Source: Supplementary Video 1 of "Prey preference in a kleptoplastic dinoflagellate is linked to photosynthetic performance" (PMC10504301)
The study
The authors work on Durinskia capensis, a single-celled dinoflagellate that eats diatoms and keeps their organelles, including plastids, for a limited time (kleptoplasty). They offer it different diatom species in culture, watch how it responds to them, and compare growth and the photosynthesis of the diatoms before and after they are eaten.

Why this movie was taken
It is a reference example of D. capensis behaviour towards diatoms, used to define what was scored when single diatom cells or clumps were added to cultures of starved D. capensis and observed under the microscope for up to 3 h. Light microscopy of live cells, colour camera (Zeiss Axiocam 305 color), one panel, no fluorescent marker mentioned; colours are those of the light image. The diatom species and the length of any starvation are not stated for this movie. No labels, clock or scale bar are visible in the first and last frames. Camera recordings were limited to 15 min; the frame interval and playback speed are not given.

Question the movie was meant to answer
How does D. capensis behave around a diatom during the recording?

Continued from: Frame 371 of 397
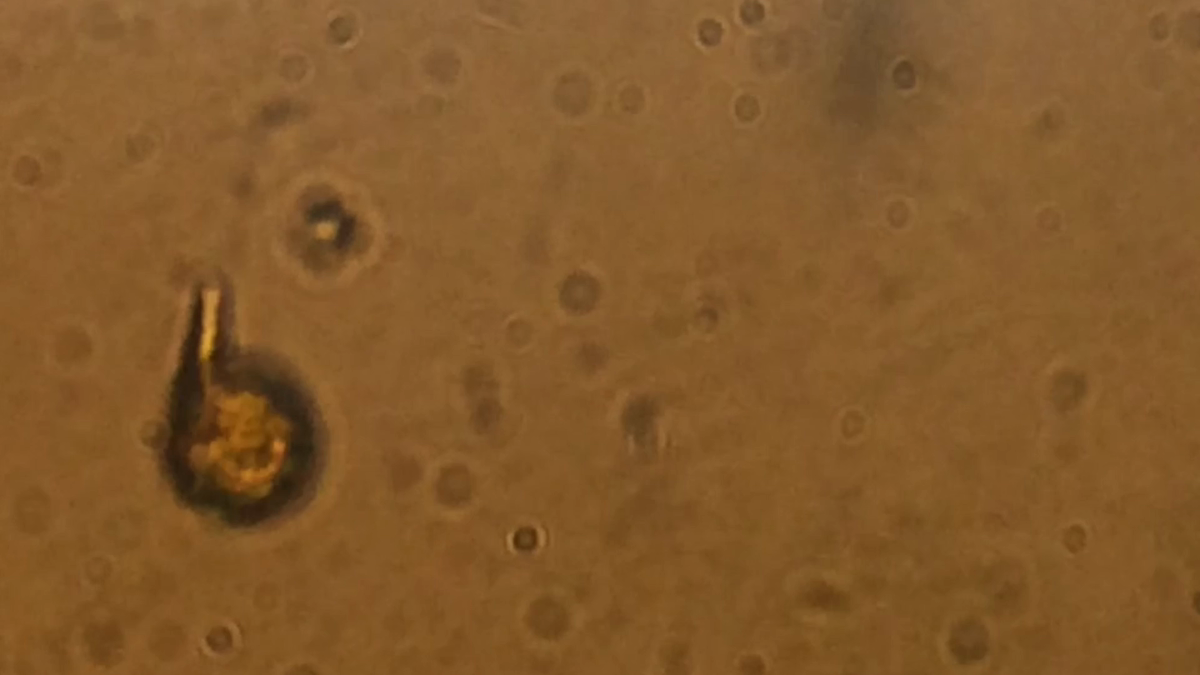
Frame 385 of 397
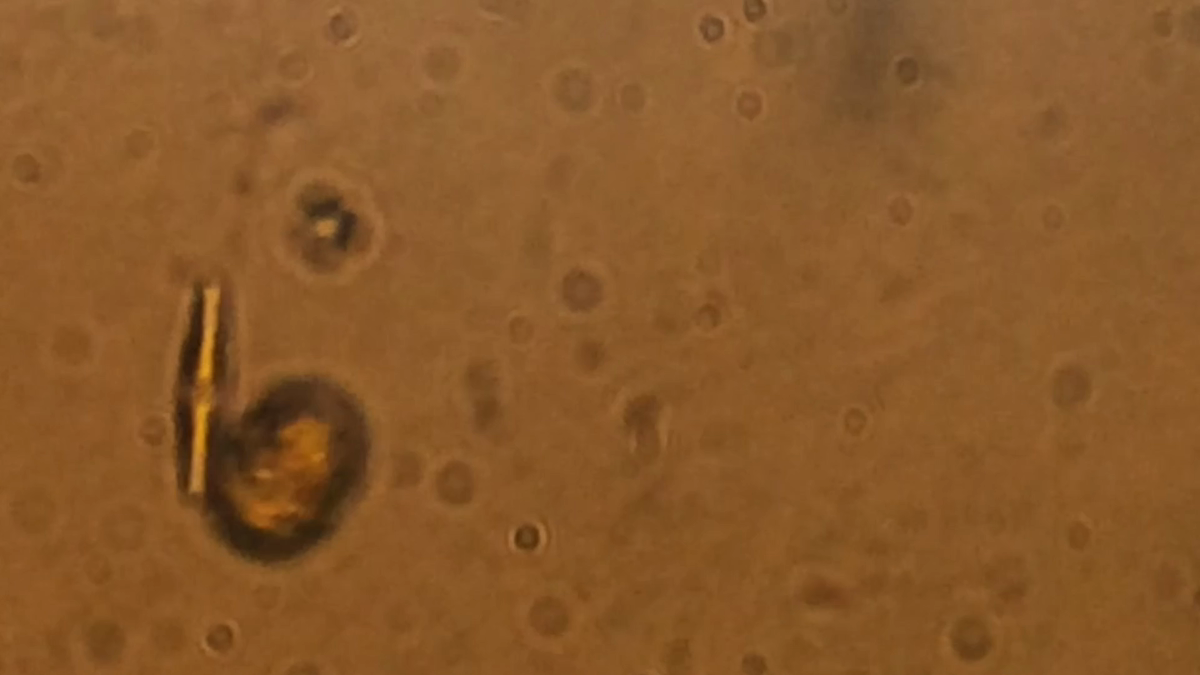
*D. capensis* completes its roll-off, makes one more brief approach and retreats, ending beside the diatom's lower end, so handling continues without ingestion. It first slides clear of the frustule, then turns alongside it, its plastids separating into two lobes. Still turning, it swings back over the lower half and hides that tip, with its long axis now oblique to the prey. A small indentation then appears on the side away from the diatom, which fits the girdle seen in profile, between two plastid-filled halves of a tilted, stiff-walled cell. It finally backs off as the lobes merge into streaks, probably blurred by a quick turn.

The diatom is exposed twice at its usual length, with pigment in both halves either side of the mid-cell gap. The local feeding left open in the last note therefore removed no obvious contents, though a small loss would not show. The diatom is neither swung nor towed as the predator's contact region shifts along it, so repeated touching or a slack, unseen tether still fits better than a rigid grip.

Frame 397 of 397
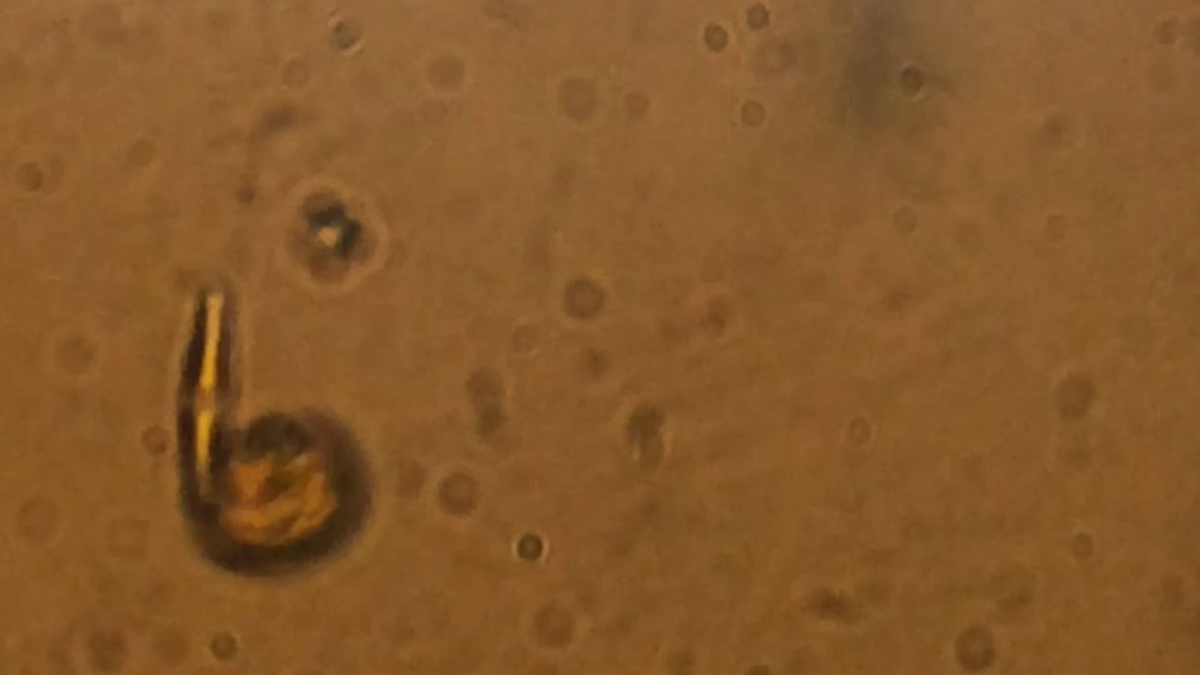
*D. capensis* ends the recording still attacking the diatom, having neither left it nor visibly begun to feed. It first withdraws until a thin strip of water separates the cells, then comes back over the lower tip, retreats to expose it, and covers it again. Its plastids go from streaks to a granular ring and back to streaks, so it keeps tilting or rotating. A reddish spot lies between the cell's centre and its diatom-facing side when it is over the prey, as in the first rocking cycles, modestly supporting a preferred face toward the prey, but an eyespot and food remains still look alike.

When exposed, the diatom has its usual length and pigment in both halves, and its free tip only drifts with the particles. The final overlap therefore probably repeats the earlier reversible ones. Over the whole movie, the persistent returns point to sustained attraction, perhaps to chemicals leaking from the diatom, or to a slack tether; neither is visible. The authors describe attacks lasting 5 to 30 minutes before the peduncle takes in organelles, so the recording may simply end, or have been taken, within that attack phase; whether this cell went on to feed cannot be judged here.

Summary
*Durinskia capensis* is a flagellate that attaches to diatoms by its ventral side, pierces them with a feeding tube (peduncle) and sucks out the organelles, leaving the frustule behind (PMC6642167). It keeps the stolen plastids for a limited time, so finding and attacking prey renews its photosynthesis. Here one cell, presumably *D. capensis* and still holding pigmented plastids, stays with one pennate diatom throughout. Real time is unknown, so times are frames.

The two cells are side by side at frame 1. To about 128 the predator rocks against one flank, covering and uncovering the diatom's lower half about every nine frames in similar poses. It straddles the frustule at 132, crosses to the opposite flank and rocks there every seven to eight frames until 186. After further presses it straddles again at 239 and crosses back by 246. It then backs off with a clear strip of water (249, 263), returns, goes over the prey once more (271–278) and rocks on top of it to about 343. Two more straddles (346, 362) end in roll-offs (352, 371). Two other swimmers pass without stopping (187–193, 329–335). At 397 the predator is still there, and the diatom shows no shortening or obvious loss of pigment.

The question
*D. capensis* stays at the diatom and attacks it persistently: it presses and withdraws rhythmically, straddles the frustule, rolls off, changes flank and returns, without visible feeding. Frames 1–128 and 138–186 show the rocking, 132, 239, 346 and 362 the straddles, and 397 the cell still at the prey. This fits the authors' description of an attack of 5 to 30 minutes before the peduncle takes in organelles. The movie answers the question for the attack phase only. Overlap in one projection does not prove contact, and no flagella, tether or peduncle is resolved. The first encounter and the outcome lie outside the recording. In the companion recordings, a cell settles on a single *N. captiva* and a second joins it, whereas cells in the sampled frames only pass a single *N. inconspicua*, so the response depends on the diatom; this movie alone, with one pair, cannot show that.

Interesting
1. The attack is rhythmic: about fourteen press-and-withdraw cycles on the first flank and seven on the second, with the predator's appearance repeating each cycle. It could be probing for a place to pierce, or swinging about a short contact. I am confident of the rhythm, not of its purpose. High-speed, high-magnification imaging of the flagella and ventral side, with the same cell beside a non-prey diatom or a glass rod, would test both.

2. The predator straddles the diatom four times with a plastid lobe on either side of the frustule, and the first two straddles lead to a change of flank. The lobes may be the two halves of the cell, which would put the girdle along the diatom. Confident of the pose, not of the anatomy. A stained theca would show which face meets the prey.

3. A compact reddish spot appears inside the plastid ring when the predator is over the diatom and tends to vanish when it withdraws. It could be the eyespot, which is ventral in this species (PMC6642167), or food remains. Low confidence. Tracking the spot in three dimensions, against cells swimming without prey, would test for orientation; electron microscopy would identify it.

4. The diatom is not rocked or towed, moving only about a twentieth of its length against nearby particles over the whole movie. A rigid grip is unlikely, but the diatom may also be stuck to the bottom. Moderately sure. Diatom exudate released from a micropipette would test attraction, and electron microscopy of cells fixed during attack could reveal a filament or peduncle.

